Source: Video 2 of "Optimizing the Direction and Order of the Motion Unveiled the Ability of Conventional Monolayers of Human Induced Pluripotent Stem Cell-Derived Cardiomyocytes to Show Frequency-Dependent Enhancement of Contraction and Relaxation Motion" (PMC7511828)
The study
The authors grow dense monolayers of human iPSC-derived cardiomyocytes (iCell Cardiomyocytes 2) on a 64-electrode microelectrode array, record field potentials and cell motion together, and test how pacing site, pacing frequency, oxygen supply and isoproterenol affect contraction and relaxation.

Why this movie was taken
It shows a cardiac cycle of an unpaced, spontaneously beating sheet, for comparison with sheets paced at different sites. It is a single phase-contrast view with a colour overlay of local motion speed computed by motion vector analysis; no fluorescent marker is used. No colour scale is printed; blue is presumably slow and red fast, with uncoloured areas showing little or no detected motion. The regular black squares are the array electrodes. The sheet was probably in 95% O2 + 5% CO2 at 37°C, as in the matching figure. The observation area is 1,365 × 1,365 µm, imaged at 150 frames per second; the movie seems slowed, with many repeated frames, and no clock is printed.

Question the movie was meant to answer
How is motion speed distributed across the sheet, and how does it change over time, during a spontaneous beat?

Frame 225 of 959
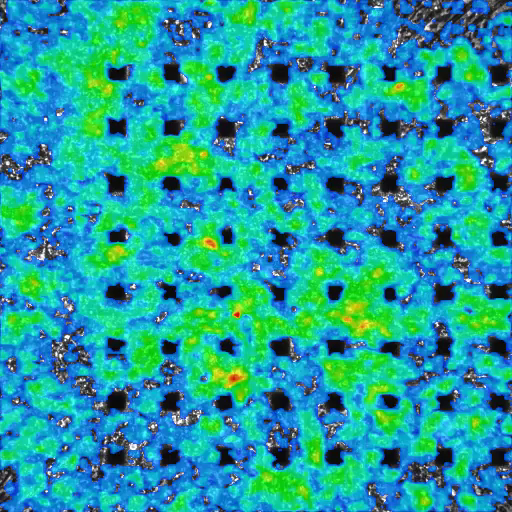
This dense sheet of human iPSC-derived cardiomyocytes, beating without pacing, has just started a contraction. Up to this point it lay in diastolic rest, with only isolated specks of apparent motion on electrodes, on bright rounded bodies and in one corner; then, in a single map step, about 87% of the field begins to move. In such sheets, a cell group that depolarizes spontaneously excites its neighbours through gap junctions. Calcium entry then triggers release from the sarcoplasmic reticulum, and the myofilaments shorten. In comparable stem-cell-derived sheets conduction runs at roughly 4–12 cm/s (PMC5339708, PMC7844414), which would cross this 1.4 mm area in about 11–40 ms, a few camera frames, so the cells should contract almost together. The abrupt start everywhere fits that, and no front is resolved.

Because the motion departs from rest, it is shortening rather than relaxation, and the cells have so far moved only about a quarter of a micrometre on average. Small groups move fastest, scattered through the centre, lower half and upper left, while still islands lie between them and a larger still patch occupies one corner. The cells are anchored to the array and joined to each other, so each is pulled by its neighbours while it pulls on them. Local speed therefore reports the imbalance of forces, not tension itself. The mosaic probably reflects uneven strength, anchorage and alignment, on a sheet activated nearly at once.

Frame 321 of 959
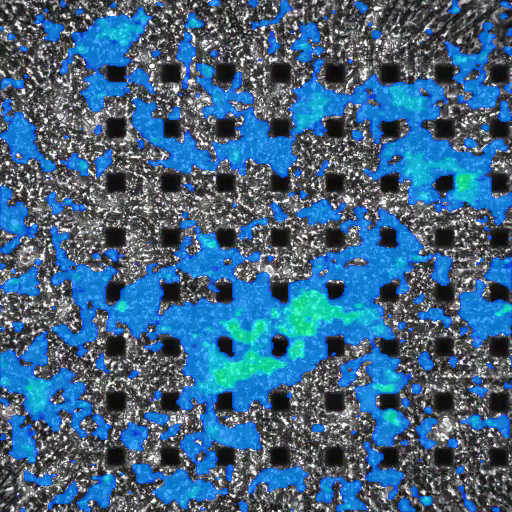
The sheet shortens in a brief burst and then slows as it nears peak shortening. Speed rises sharply in one map step, with the fastest groups in the upper left and in the right and lower parts of the sheet, while the lower centre moves modestly. The fast patches then fade, and motion becomes smoother and concentrates in a diagonal band across the lower centre, which is still shortening when much of the sheet shows no detected motion.

The slowing is not a return to rest: the cell texture keeps moving away from its starting position and now lies about 1.4 µm from it on average, up to about 2.8 µm in the most displaced places. The upper-left cells and the lower-centre cells have moved in opposite directions, toward the strip left of centre that lies between them, and that strip has moved only about half a micrometre. The cells are therefore shortening against one another as well as against the array.

The cells that move fastest early are not those that move longest, so fixed differences in strength or anchorage cannot alone explain the mosaic. As myofilament force approaches balance with neighbours and substrate, speed falls even though tension is high. The lower-centre cells may develop force later or keep being pulled by the tissue around them; the lag seems too long for conduction delay.

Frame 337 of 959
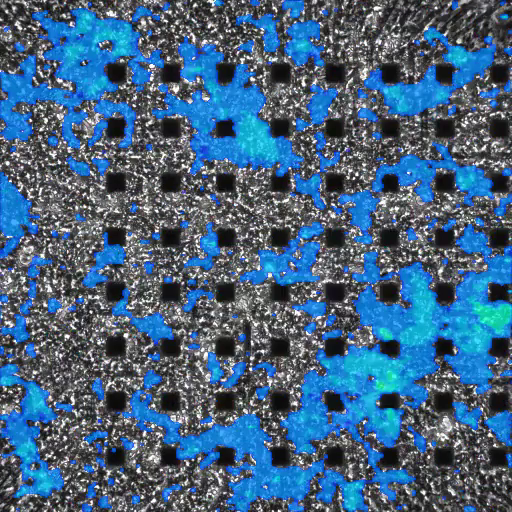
The sheet is at the turning point of its first contraction. Cell displacement no longer grows but stays near 1.4 µm on average, so the low-speed motion left is adjustment around peak shortening rather than rest. The lower-centre band, the fastest region just before, is now almost without detected motion, while a broad group to its lower right has sped up around spots that were already moving. Cells in the upper left and upper centre also move over wider areas, whereas a patch on the right, above mid-height, fades.

Because these places are separate and speeds stay low, this looks like a shifting balance of forces, not a new activation wave. The still lower-centre cells are not relaxed: they are held about 2 µm from their starting place by active pull. Probably tension begins to fall, or to be outweighed, in some groups before others, so that the places that move are those where the balance breaks first.

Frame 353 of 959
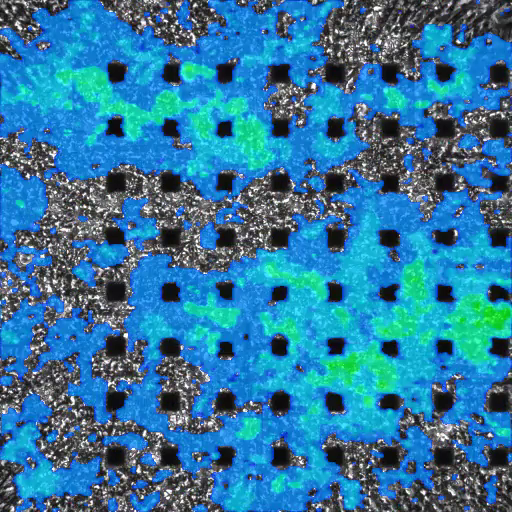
The sheet starts to move back from peak shortening, almost as a whole. Cell displacement, steady during the lull, now falls, and the upper-left and lower-centre cells both reverse, moving apart from the strip they had approached. Falling tension, through calcium reuptake and cross-bridge detachment, would let compressed contacts and strained attachments recoil; a change in which cells pull hardest would also reverse the motion, and the two cannot be told apart here.

Motion spreads outward from the groups already moving during the lull, at the right edge, lower right, upper left and upper centre, and they remain among the faster regions. The lower-centre cells, nearly motionless just before, move again at low to intermediate speed. A still strip persists left of centre, between the upper and lower moving regions. The cells on its two sides move in opposite directions, so it is probably a line where opposing pulls balance rather than tissue that relaxes later.

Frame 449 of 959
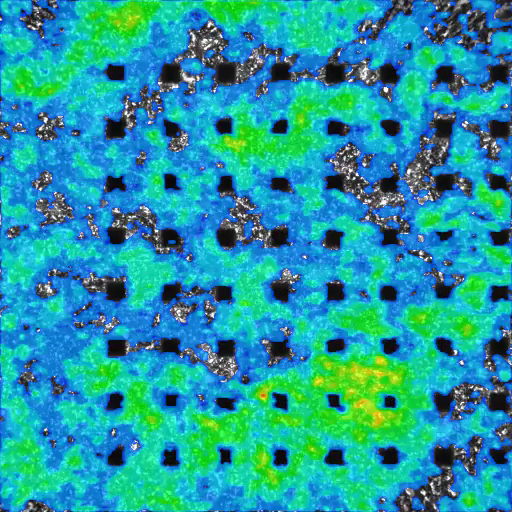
The sheet swings through its starting position and out the other side in one large, organised surge, which is now slowing. Cells in and to the right of the lower centre, including the band that paused in the lull, accelerate into a broad fastest domain, and a smaller one peaks with it in the upper left. They are fastest as they pass near their resting positions, and they do not stop there. By the end, the upper-left cells lie about 1.3 µm and the lower-centre cells more than 2 µm beyond where they began, on the side opposite to their first displacement.

Simple recoil would only bring the cells home, and inertia is negligible at this scale, so other cells must be pulling them. Probably tension falls first in the cells that had drawn both domains toward the strip, while tissue farther out, some of it outside the field, still pulls. In other iPSC-derived cardiomyocyte sheets on rigid surfaces, such multiphasic motion occurs despite uniform action potentials, and it largely disappears when the sheet is detached; models attribute it to cells of unequal strength stretching one another and to uneven adhesion (PMC9299844).

The strip stays slow throughout, with its neighbours now moving away from it on both sides, as expected of a balance line. The larger domain's remaining fast motion shifts roughly one and a half electrode spacings toward the lower right, probably because neighbouring cells change tension at different times.

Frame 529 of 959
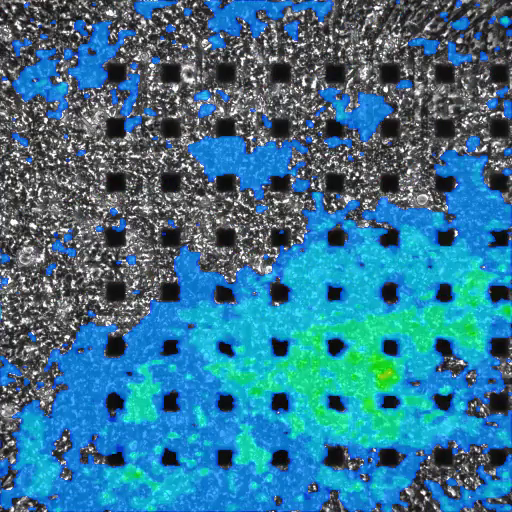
The sheet pauses in its second displaced position, then recoils toward rest in a further burst that quiets unevenly, the upper-left cells before those lower and to the right. As the previous surge fades, the fastest movement passes to cells in the upper centre and then the upper left, while overall displacement levels off. The domain right of the lower centre then speeds up again to a sharp peak, as the upper cells are already slowing. By now most of the upper-left half shows no detected motion, while the lower-right domain still moves at low to intermediate speed.

This last burst brings the cells back toward where they started, so it is the final recoil: calcium removal and cross-bridge detachment have probably proceeded far enough that no cell group still pulls its neighbours away from rest. The upper-left stillness is therefore near-rest, not a pause at peak shortening. The two domains need not differ in relaxation rate to stop at different times. The lower cells were displaced almost twice as far as the upper-left cells and have farther to return, although later loss of tension there, or in the tissue pulling on them, could add to the lag.

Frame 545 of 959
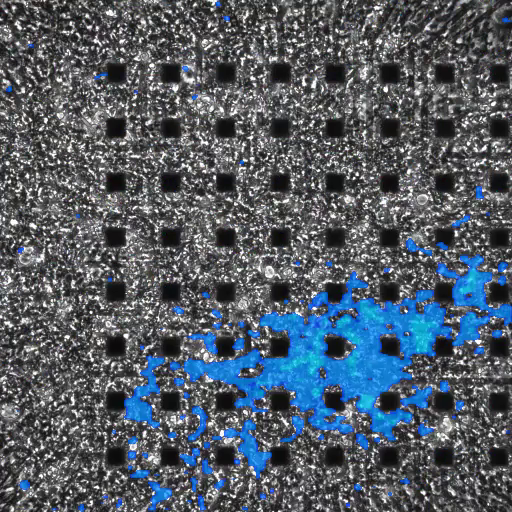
The sheet is coming to rest, with nearly all of it now below detectable motion. Its cells are almost back at their starting positions, mostly within about 0.2–0.3 µm, so this is the end of relaxation rather than a pause in a displaced state. Calcium would by now be largely back in the sarcoplasmic reticulum or out of the cell, few cross-bridges would remain attached, and the last elastic recoil would be slowed by viscous drag within the tissue.

The lower-right domain shrinks from its edges and slows to low speed, while the lower-left cells fall almost silent. Most of what still moves, including small outlying groups to the left and near the right edge, was among the fastest tissue just before and still has some distance to return. The domain may therefore simply have more speed to lose before dropping below detection, which does not require tension to fall later there.

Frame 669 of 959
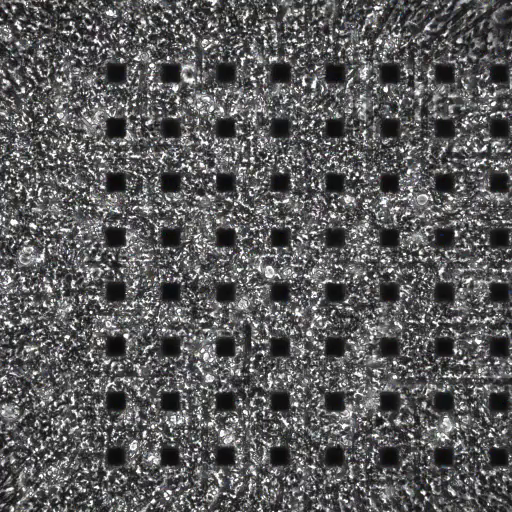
The sheet has reached diastolic rest and stays there. The lower-right domain, the last to move, drops below detection early in the interval, and no coherent motion returns anywhere. The cells have come back to within a small fraction of a micrometre of their places before the beat, which confirms that the final burst was relaxation; any remaining offset closes too slowly to register as motion. The few remaining specks flicker, many over electrodes where there is no cell texture to track, so they are probably noise. The domain's quick disappearance also fits its having had more speed to lose, rather than much later relaxation.

No cell group beats on its own during the rest, as expected if gap junctions keep the sheet on one rhythm. Stillness means balanced forces, not zero tension. Electrical activity is invisible here, but in other iPSC-derived cardiomyocytes weak inward-rectifier current together with a pacemaker current sustains spontaneous activity (PMC8235371), and calcium release probably contributes; slow depolarization toward the next beat is probably happening now.

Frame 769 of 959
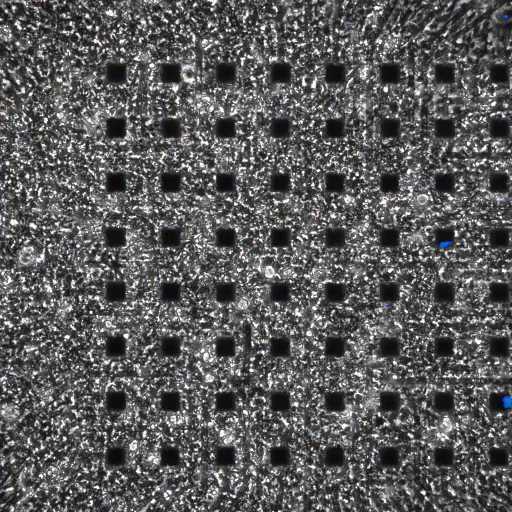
The sheet stays in diastolic rest, with no cell group moving coherently. The isolated specks change place from moment to moment and mostly sit on or beside electrodes, where there is little texture to track, or on bright rounded bodies, so they are probably tracking noise rather than twitching cells.

The cells hold the positions they returned to, which strengthens the reading that the beat has ended. There is also no sign of local early contraction or of a gradual build-up of motion before the next beat. That is expected if the cells are depolarizing slowly: until the membrane reaches threshold and calcium channels open together, cytosolic calcium should stay too low to recruit many cross-bridges. Small calcium releases or slow creep below the detection limit could still be occurring. The rest seen since the beat is still shorter than the moving phase, about 13 map steps against 21, so it gives no reason yet to expect another beat.

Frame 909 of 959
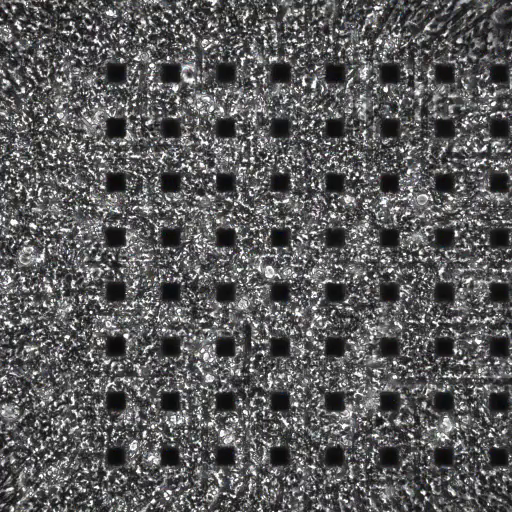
The sheet remains in diastolic rest, and no cell group starts a new beat. The last isolated specks, on or beside the electrodes and near the right edge, disappear early without spreading to neighbouring cells, which supports reading them as tracking noise rather than local twitches. Pacemaker depolarization is probably still below threshold, but an electrical change without movement would not show here.

The later part of this stillness could include a held or repeated image, so it adds little evidence about how long diastole lasts.

Over the beat, then, the cells left rest in one direction, paused, swung past their starting positions to the other side, paused again and recoiled home, with the fastest sites changing each time. That fits electrically coupled cells sharing one rhythm while pulling unequally on one another.

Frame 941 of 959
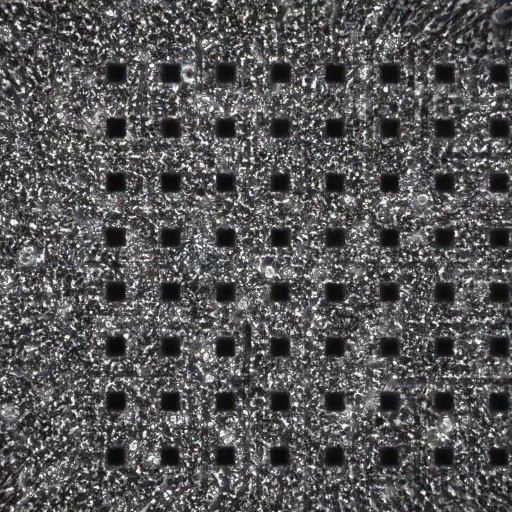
The sheet is still in diastolic rest: no cell group regains detectable motion, and neither the cell texture nor the rounded cells or debris on it shift relative to the electrodes. The membrane has therefore probably not yet reached the threshold that would open calcium channels across the coupled sheet and start another contraction. Slow pacemaker depolarization could be under way, but it would leave no trace in a motion map.

Because even the isolated specks are gone, this stretch could be a held image, so it adds little to the case for rest and says nothing reliable about how long diastole lasts.

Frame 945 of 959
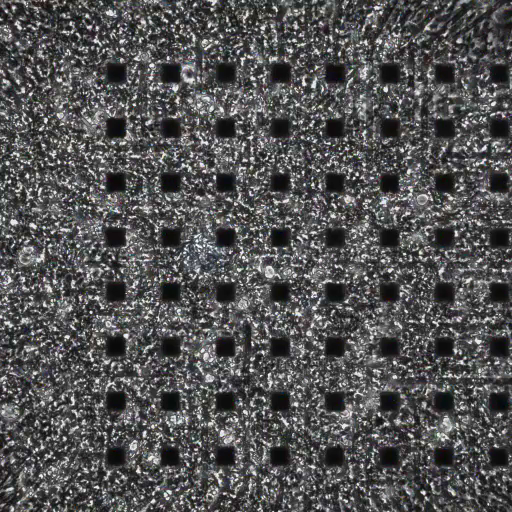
The sheet remains in diastolic rest, with no contraction spreading through it and no shift of cell texture relative to the electrodes. A faint tint appears over textured tissue left of centre, about one electrode spacing across, but the cells beneath it do not move, and it is pale and diffuse, unlike the saturated, sharply bounded patches that mark even the slowest moving cells during the beat. It is therefore probably an image-compression effect, not slow creep or the first twitch of a pacemaker group.

The beat seen here began in nearly all of the field within one map step, so a new one would be expected to appear the same way, not as a weak patch that stays put.

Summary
In a coupled cardiomyocyte sheet, depolarization spreads through gap junctions, calcium release drives shortening, and calcium removal allows recoil. Because the cells are attached to each other and to the array, their speed reflects force imbalance rather than tension.

The sheet rested until frame 225, when nearly all of it began to move in one map step. Following the cell texture gives the direction that the speed map lacks. The first burst (225–321) was shortening: cells moved about 1.4 µm on average, with upper-left and lower-centre cells approaching a slow strip between them. At the lull near 337 they turned. In the second surge (353–449) they moved apart, passed their resting positions and came to lie on the opposite side. After a second lull (about 465–481), the third burst, fastest in the lower right at 513, was the recoil to rest. The upper-left cells quieted by 529, the lower-right domain slowed at 545, and the sheet was at rest by 561, apart from probable tracking noise. A faint tint at 945 lies over cells that do not move and is probably a compression effect.

Each map is held for 16 frames. A companion recording without overlay shows the same displacement sequence in the beats checked; if it runs one camera frame per movie frame, a map step is roughly 28 ms, shortening lasted about 0.2 s, the whole motion about 0.6 s, and beats come about 1.8 s apart. These times are estimates.

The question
Motion was unevenly distributed, and the pattern changed through the beat: a fine mosaic at onset (225), scattered fast groups (241), a lower-centre band (289–321), two broad domains separated by a slow strip (369–417), a lower-right domain (497–545), then rest. There were three surges and two lulls, and at both lulls the cells were displaced, not relaxed. Low speed therefore does not mean rest. No travelling front was seen, which fits near-synchronous activation, though conduction could be too fast to resolve here. The edge-paced sheet shows very similar maps at matching phases (correlations mostly 0.8–0.95) and the other paced sheet somewhat less similar ones (mostly 0.7–0.85), so much of the pattern belongs to the tissue, with some effect of the activation route. Without a printed scale, actual speeds cannot be read from the map's colours.

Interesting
1. The strip left of centre stayed slow while its neighbours first approached it and then moved apart. It probably lies where opposing pulls balance; strain maps with traction force microscopy would test whether its cells are slack or under high tension.

2. The cells overshot their resting positions, which recoil alone would not produce. Other iPSC-derived cardiomyocyte sheets on rigid surfaces show multiphasic motion despite uniform action potentials, attributed to uneven strength and adhesion (PMC9299844). Tissue outside the field probably kept pulling as the cells inside lost tension. Repeating the recording on a soft gel, with calcium imaging, should remove the second surge if this is right.

3. The lower domain was fastest in the second and third surges and last to stop, but its fastest cells were not exactly the same: the centre of fast motion lay roughly 190 µm further to the lower right in the third. It was also displaced farther, so it had more distance to return; slower calcium removal or weaker anchorage could add to this. Calcium decay times, local stiffness and speed curves normalized to their peaks would separate them.

